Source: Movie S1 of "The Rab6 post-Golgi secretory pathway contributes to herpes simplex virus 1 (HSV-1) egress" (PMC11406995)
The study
The authors use live-cell fluorescence microscopy of cultured cells to follow HSV-1 particles late in infection, and compare their positions and movements with those of Rab6a, a small GTPase of the host cell used as a marker of the Golgi and of secretory vesicles that leave it.

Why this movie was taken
It is part of the basic description of infected Vero cells (African green monkey kidney). The cell received an HSV-1 amplicon vector expressing EmGFP-Rab6a (green) and the helper virus HSV-1 OK14, whose capsid protein VP26 is tagged with mRFP (red). Live imaging by oblique microscopy, in which an inclined light sheet lights a thin section of the cell, at about 6 hours after infection. Three panels appear to show, left to right, merge, green alone and red alone. The scale bar is probably 10 µm, as in the matching figure; frame interval and total duration are not stated.

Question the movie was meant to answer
Where in an infected cell are the Rab6a and capsid signals found, and how do their positions compare over time?

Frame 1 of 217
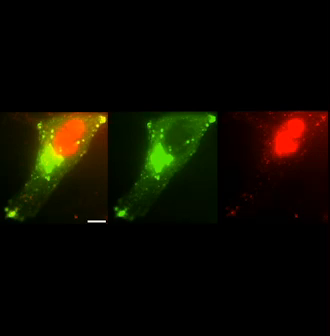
This Vero cell is well into HSV-1 infection: its nucleus is building capsids while some capsid-sized particles are already in the cytoplasm. VP26-mRFP, which decorates the outside of the capsid, fills the nucleus, where capsids assemble and package DNA; the saturated signal probably combines unassembled VP26 with capsids too crowded to resolve. Fainter VP26 puncta lie around the nucleus and at the far ends of the cell, consistent with capsids that have left the nucleus, although puncta alone cannot show whether they are enveloped.

From other work, nuclear capsids cross both nuclear membranes, acquire their final envelope by budding into Golgi- or endosome-derived membranes, and travel to the surface inside vesicles. Rab6a, when GTP-bound, sits on Golgi membranes and on carriers that motors move along microtubules toward the plasma membrane. Here EmGFP-Rab6a marks a compact Golgi mass beside the nucleus, scattered vesicles, and bright accumulations at the cell's extremities, with a dim cytosolic pool and little in the nucleus.

The two markers thus differ at their main sites but share the periphery, notably the cell tips. The movie can test whether individual capsids travel with Rab6a carriers; overlap in one frame, especially where nuclear glow or crowding mixes the signals, cannot.

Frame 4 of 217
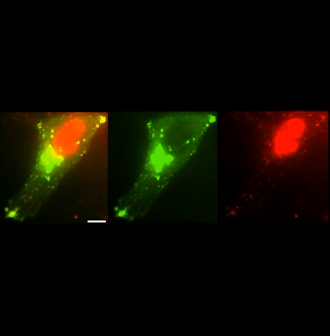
Over these few frames the Rab6a compartments show two mobility classes, while the overall layout of the cell holds. The Golgi mass, the accumulations at the cell tips and most of the large Rab6a puncta around the nucleus stay put. The smaller, fainter puncta rearrange along the cell margin and below the Golgi. One punctum at the nucleus edge drifts roughly half a micron away from a brighter neighbour that does not move.

The still structures are probably docked, tethered or too large to be hauled easily. The small ones behave like carriers, which in other cells are pulled along microtubules by kinesin and dynein, though some may simply be moving in or out of the thin illuminated section. The gap between frames is too uncertain to give speeds.

Nuclear VP26 is unchanged, as expected because capsid assembly is far slower than vesicle traffic. A faint VP26 punctum lies within about half a micron of the drifting Rab6a punctum in each frame, so it may carry a capsid, but so short a drift cannot show that the two travel together. The other dim VP26 puncta cannot be followed confidently here.

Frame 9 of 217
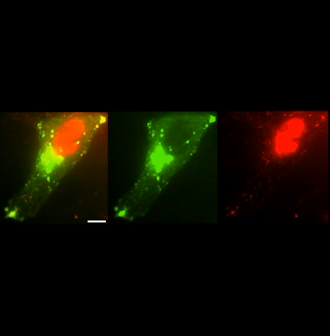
The infected cell now gives its first good candidate for a capsid riding with Rab6a. The small Rab6a punctum that had begun to drift along the nuclear edge pauses briefly, then runs steadily about 3–4 µm toward the nearer cell tip, leaving its bright neighbour behind. The faint VP26 punctum beside it keeps within about half a micron over the same frames, now along a path long enough to suggest shared travel.

Leakage of Rab6a signal into the VP26 channel is unlikely, since equally bright Rab6a compartments near the Golgi give almost no VP26 signal. The simplest reading is a capsid inside or attached to a Rab6a carrier. The pause followed by directed movement suggests a motor pulling it along a microtubule, probably kinesin if the plus ends face the tip, but neither track nor motor is labelled.

It is not the only traveller. On the margin below the tip a fainter Rab6a punctum moves the opposite way, about 2–3 µm away from the tip, with VP26 visible on it by the end. Below the nucleus a VP26 punctum with weak Rab6a moves about 2 µm toward the marginal particles. The Golgi mass, the tip accumulations and most perinuclear VP26 puncta stay put.

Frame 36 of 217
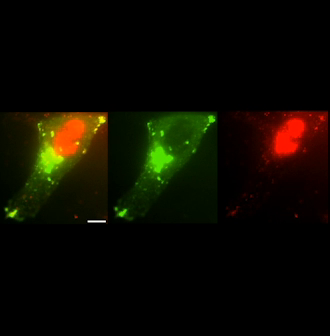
The probable capsid-carrying Rab6a vesicle is delivered to the cell tip. VP26 and Rab6a move together from the nuclear edge for roughly another 9 µm by frame 17, nearly stop beside the tip for a few frames, then creep into the accumulation, where by about frame 26 neither stands out. That run-then-stall pattern strengthens the case for motor-driven transport ending in capture at the cortex, though joining the cluster, leaving the thin section and secretion cannot be told apart.

A second particle reverses. The fainter shared punctum on the margin reaches about 15 µm from the tip by frames 13–16, then turns and runs about 5 µm back toward it, VP26 and Rab6a together, joining the string of particles below the tip by about frame 30. Rab6a vesicles in other cells reverse as kinesin and dynein compete (PMC7710357), which would fit, though neither is labelled here.

Other double-positive particles are not running. One just below the tip creeps roughly 2 µm away from it, and a closely spaced pair on the margin beside the nucleus only shuffles. On the Golgi side, two large Rab6a compartments come together, perhaps fusing or merely touching. The Golgi mass is unchanged.

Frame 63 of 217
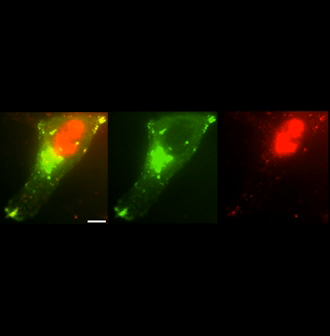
The Rab6a compartments that came together between the Golgi and the nearby cell corner now behave as one deformable membrane. They spread into a V, then draw out a thin tubule along the nuclear edge, about 6 µm end to end at its longest, which partly shortens again by the end. Staying joined while changing shape favours fusion over chance contact, though tethering remains possible. In other cells, motors pull such tubules from Rab6a membranes along microtubules, so this is probably pulling followed by partial release. No distinct VP26 punctum follows the tubule, so Rab6a membrane remodelling need not involve a capsid.

Below the Golgi, a VP26 particle makes a short run and then parks. About frames 39–43 one of two touching VP26 puncta hops roughly 4 µm along the margin toward the nucleus. It stays there for about 18 frames with a small Rab6a punctum on it, so this is another shared particle, though its Rab6a is modest.

The double-positive pair on the margin beside the nucleus tightens into one spot and shifts only about 1 µm, while those below the tip reshuffle locally, consistent with tethering or short, interrupted transport. The Golgi and tip accumulations hold steady.

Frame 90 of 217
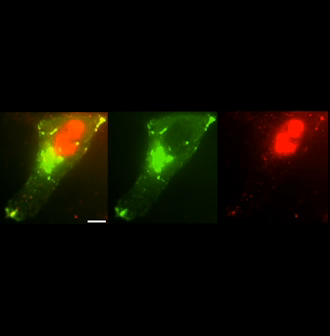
The Rab6a membrane beside the nucleus goes through a second cycle of stretching and recoil, supporting the earlier reading of pulling and release. It stays short at first, then thins to about 7 µm along the nuclear edge and looks beaded, before shortening to a rod of about 5 µm with a swelling at each end. Beading could mean the membrane is close to splitting, or uneven cargo, but no fragment is seen leaving. Again, no VP26 punctum clearly follows it.

At the nearer tip, double-positive particles along the margin close up against the main cluster, spread into a string, then draw together again. This back-and-forth looks more like tethering or short two-way transport than steady delivery. A faint Rab6a carrier also leaves the string and works about 4–5 µm along the margin away from the tip, backing up once; no VP26 peak follows it, so Rab6a carriers use this route without a detectable capsid.

Below the Golgi, the parked VP26 particle moves off about 5 µm toward the far tip by about frame 76, its Rab6a partner fading on the way. The spots at the nuclear edge and lower margin barely move. Small Rab6a puncta in the long extension look sparser, through departure, focus change or bleaching, while the Golgi holds steady.

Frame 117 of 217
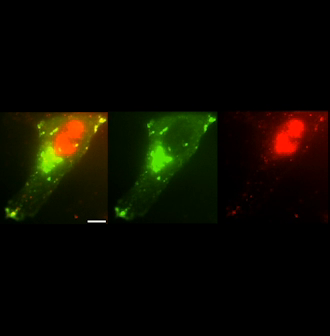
The double-positive particles below the nearer cell tip gather into a compact clump while the bridge to the main accumulation thins, leaving the two about 2 µm apart. They form a continuous string for the first half of the interval, and the gap then opens over several frames. VP26 puncta lie at both sites, so capsids remain with Rab6a membrane on either side. This reversal of the earlier closing-up supports tethered or short two-way movement over one-way delivery; it probably reflects opposing motors or cortical tethers, neither of which is labelled.

Elsewhere transport is slow. The double-positive spot at the nuclear edge creeps just under 1 µm toward the Golgi, and one along the margin shifts similarly toward the tip. The Rab6a rod beside the nucleus lengthens only slightly and shortens again, keeping its swollen ends without visibly splitting, so the earlier beading did not lead to fission here. The Golgi and nuclear VP26 hold steady.

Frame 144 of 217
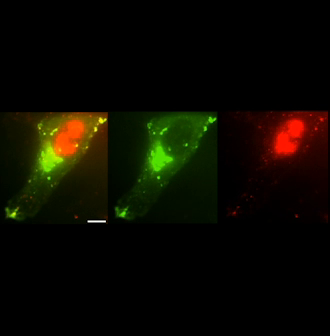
The clump below the nearer cell tip now sheds a particle instead of only changing shape. The clump first tightens. About midway through the interval a small Rab6a punctum, with VP26 moving along with it, separates from its lower side. It moves along the margin away from the tip until it is about 5 µm from the clump, then drifts back slightly. Particles can therefore leave this peripheral site as well as arrive, which supports reversible tethering and two-way transport. Dynein could drive the inward run if microtubule plus ends face the tip, though that is a guess.

The long extension is active too. On its lower margin, below the Golgi, a VP26 punctum with weak Rab6a moves about 5 µm toward the nucleus late in the interval, passing a Rab6a compartment on the way. On its other margin a shared particle creeps about 2 µm toward the Golgi.

Most other shared particles stay parked, including the spots at the nuclear edge and lower margin. The Rab6a rod keeps its dumbbell shape without dividing. Faint Rab6a streaks come and go beside the Golgi, perhaps thin tubular carriers, without a clear VP26 partner. The Golgi layout holds steady.

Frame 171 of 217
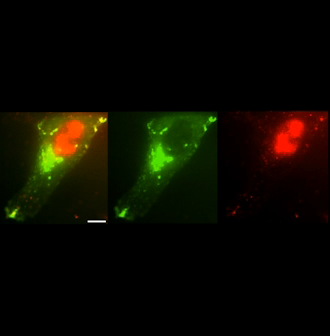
The infected cell moves shared Rab6a–VP26 particles outward and inward at once, while most others stay parked. Below the nearer tip, the particle shed earlier drifts back to the clump by about frame 151. Around frame 157 a particle, perhaps the same one, leaves the clump again and runs about 6 µm along the margin, VP26 and Rab6a together, reaching the spot beside the nucleus by about frame 166. The spot splits briefly as the particle arrives, then becomes one elongated body, so this body forms by delivery, while its fainter neighbour stays separate. Whether the membranes fuse or only dock is not resolved.

Below the Golgi, the VP26 particle that had been moving toward the nucleus turns at about frame 148 and runs some 13 µm the other way, deep into the long extension, by about frame 166. A weak Rab6a punctum accompanies it in most frames. Reversal within one track is what opposing motors on a single cargo can produce in vitro (PMC10662051), but no motor is labelled here.

The bright spot at the nuclear edge stays parked, the Rab6a dumbbell remains undivided and the clump stretches along the margin. Small Rab6a puncta rearrange along the Golgi's outer edge without a clear VP26 partner.

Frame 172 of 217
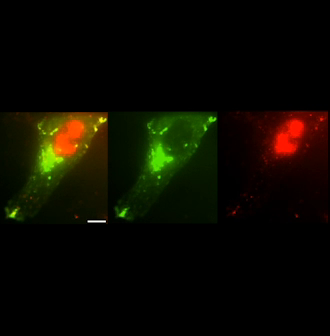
The infected cell shows no clear transport event in this single-frame step. The double-positive body along the margin beside the nucleus looks slightly slimmer and more elongated but keeps its position, a difference too small to separate from flicker or a slight tilt of the particles within the thin illuminated section. Its faint neighbour, the spot at the nuclear edge and the clump below the nearer tip all hold their places, as do the Rab6a dumbbell, the Golgi and nuclear VP26.

This stillness shows only that these shared Rab6a–VP26 particles do not run between two consecutive frames. It fits the earlier reading that most are tethered or paused, but one step is too short to tell a stable anchor from a brief pause between motor-driven moves.

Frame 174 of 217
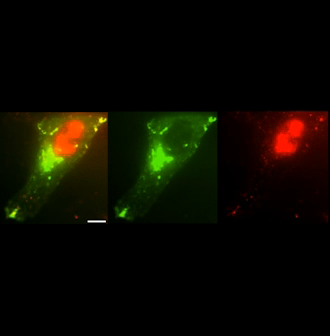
The infected cell again shows no clear transport. The shared Rab6a–VP26 particles keep their places at the nuclear edge, along the margin and below the nearer tip, and the Rab6a dumbbell and Golgi also hold. The slimmer shape of the double-positive marginal body persists without any shift along the margin, so it gives no sign of a motor-driven run.

The only possible change is among the dimmest VP26 puncta. One just below the nucleus is lost after the first frame, while another becomes visible near the Golgi's lower nuclear side and stays there. They lie about 10 µm apart, with nothing linking them, so capsids moving into or out of the illuminated section, or signal near the detection limit, explain this better than one fast run. Nuclear VP26 only flickers in brightness, which does not indicate capsid assembly or release. The stillness now spans a few frames, still too few to separate tethering from a pause.

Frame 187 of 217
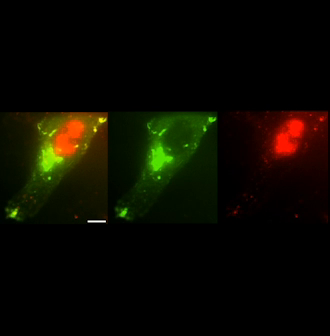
The double-positive body along the margin beside the nucleus comes apart. It stays a short rod at first, then about midway through the interval resolves into two or three smaller Rab6a puncta in an arc some 3 µm across, which only shuffle afterwards. This suggests a loose group of compartments held on a common anchor rather than one fused membrane, although a fused body breaking up would look the same. One main VP26 spot stays within the group, so not every Rab6a punctum in it need carry a capsid.

The clump below the nearer tip also reorganises in place: its elongated upper part draws out into a dimmer spot above a compact bright one, without running away. Brief pulls by opposing motors on tethered particles would explain both changes, though neither is labelled. Thin Rab6a streaks come and go between Golgi and margin, perhaps tubular carriers, with no clear VP26 partner. The nuclear-edge spot, dumbbell and Golgi hold steady.

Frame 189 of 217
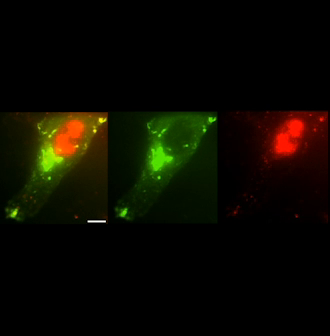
The long Rab6a membrane beside the nucleus, on the Golgi side, is now narrowing towards a possible split. At first it is a nearly continuous rod. In the next frame its Golgi-facing end rounds up into a bright spot, and by the end a dimmer gap, under about 1 µm wide, separates that spot from the elongated remainder. The two pieces stay in line and neither moves off, so this could be fission or a neck too thin to resolve. In uninfected cells, myosin II and the kinesin KIF20A help cut Rab6 carriers from Golgi membranes (PMC5665954), so a pull on the neck is plausible here, though neither is labelled and this membrane lies off the Golgi. No distinct VP26 punctum marks either piece, so a capsid need not be involved.

The shared Rab6a–VP26 particles at the nuclear edge, margin and nearer tip make no clear run, and the Golgi and nuclear VP26 hold steady.

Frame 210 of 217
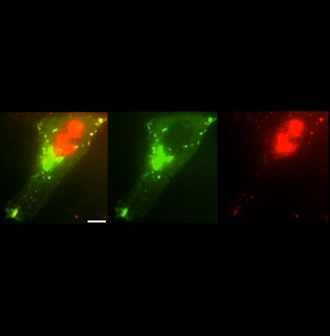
The Rab6a membrane on the Golgi side of the nucleus has divided. Its rounded end pulls away from the rod, quickly at first, then slowly, ending about 3 µm closer to the Golgi while the rod stays put, so the gap marks a lasting separation. Tension on the neck is a plausible cause, and no VP26 punctum follows the freed piece.

At the nearer tip, the double-positive clump loosens into a string along the margin. Its brightest part then runs about 4 µm away from the tip, with VP26 and Rab6a moving together, and drifts back about 1 µm, leaving a dimmer punctum nearer the tip. The scattered marginal group has meanwhile resolved into one main spot about 2 µm closer to the tip. Opposite movements along one margin support two-way, motor-driven transport over one-way delivery.

A thin Rab6a streak, at least 5 µm long, extends outward from just below the Golgi late in the interval. A faint VP26 blob appears near its Golgi end and weak VP26 then lies along it, so this tubule may carry capsids or capsid protein, though the signal is near the detection limit. The nuclear-edge spot barely changes.

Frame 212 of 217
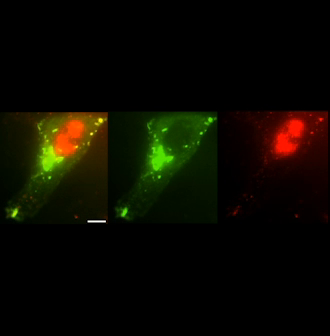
The infected cell shows no clear transport over these two steps. The shared Rab6a–VP26 particle that had run away from the nearer tip now holds its place along the margin, with both markers still together and its dimmer neighbour still beside it. Its earlier run has therefore given way to at least a brief pause, as expected if motor pulls alternate with tethering, though this is too short to show a lasting anchor. The nuclear-edge spot and tip cluster also stay put.

The thin Rab6a streak below the Golgi keeps its position and length, with one end near a small punctum under the Golgi, and the weak VP26 signal along it persists. That fits a paused or anchored tubule that may hold capsids, but attachment to the Golgi is not resolved and single capsids cannot be picked out on it. The divided Rab6a pieces remain apart, and the changes in the dimmest VP26 puncta are no more than flicker.

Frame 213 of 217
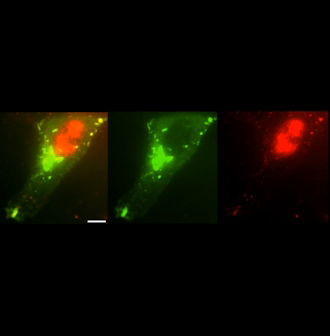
The infected cell makes no clear transport move in this single step. The shared Rab6a–VP26 particle that had run away from the nearer tip stays where it stopped, with its dimmer neighbour still beside it, so its pause now lasts a little longer. The tip cluster and the spot at the nuclear edge also hold.

The small double-positive body farther along the margin looks slightly more drawn out, and a very faint Rab6a punctum near the nuclear-edge spot may have shifted by about 1 µm. Both changes are close to the flicker between frames, and movement through the thin illuminated section could produce them, so neither counts as a motor-driven run.

The Rab6a streak below the Golgi persists, which mildly supports a paused or anchored tubule. The Golgi and nuclear VP26 are unchanged. One step still cannot separate tethering from a brief stop.

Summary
This infected cell keeps its main capsid store and its main Rab6a store apart, and the two meet on small cytoplasmic particles that mostly wait but sometimes run, in both directions. VP26-mRFP fills the nucleus, where capsids assemble; EmGFP-Rab6a marks the Golgi, vesicles and the cell tips. Times are frame numbers, as the interval is unknown.

A capsid–Rab6a particle ran about 12 µm from the nuclear edge to the nearer tip (4–26), while another on the margin moved away from the tip, turned and came back (4–30). The clump below that tip shed a particle that returned (130–151). A further particle left and joined a marginal spot (157–166), and the clump's brightest part later ran about 4 µm inward (190–210). Below the Golgi a VP26 particle with weak Rab6a moved toward the nucleus, then ran about 13 µm down the extension (126–166). This fits two-way motor transport interrupted by tethering, though motors and tracks were unlabelled.

Rab6a membrane beside the nucleus joined, stretched and recoiled from about frame 36, then split (188–210) without a clear capsid. Nuclear export, envelopment and release were not resolved.

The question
The movie answers this well for layout and fairly well for shared movement. VP26 is strongest in the nucleus and Rab6a in the Golgi throughout. They overlap at puncta along the margin, at the nearer tip and below the Golgi; at the nuclear edge VP26 is hard to separate from nuclear glow. Large Rab6a compartments near the Golgi lack VP26, so overlap is not leakage between channels. Joint movement is clearest in frames 4–30, 130–166 and 190–210, and stationary overlap dominates frames 31–129 and 167–187. At the far tip crowding hides one-to-one matches. Rab6a also gathers at the cell periphery without active infection (the paper's Movie S2), so peripheral Rab6a alone does not report virus. One cell and limited resolution cannot show whether capsids are enveloped inside Rab6a vesicles or need Rab6a to move.

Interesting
1. Capsid–Rab6a particles leave the tip region as well as approach it, and some reverse. The periphery may be a reversible holding site rather than a one-way exit. In HeLa cells infection increases Rab6 carrier delivery to cell tips (PMC4345966). I am confident of the two-way movement, less so of its meaning. Faster imaging with labelled microtubules, kinesin or dynein inhibition and a release reporter would test this.

2. Rab6a membrane stretched repeatedly before dividing. A neck under tension may resist cutting until a late trigger. I am fairly confident of the separation, but not its cause; a merely tethered pair is possible. Myosin II helps cut Rab6 carriers in uninfected cells (PMC5665954) but is largely dispensable for HSV-1 yield (PMC4345966), so myosin II inhibition with super-resolution imaging and uninfected controls would help.

3. Nuclear VP26 is notched from frame 1, and the notch deepens, losing about a quarter of its signal by frame 205, while a bright spot outside the cell loses about a tenth. Cytosolic Rab6a is as low in the notch as in the rest of the nucleus, so it is probably a nuclear subregion that excludes capsids. Bleaching or focus drift could still explain the deepening, because the lobes are saturated. Unsaturated 3D imaging with DNA, nucleolar and ICP8 markers would test this.

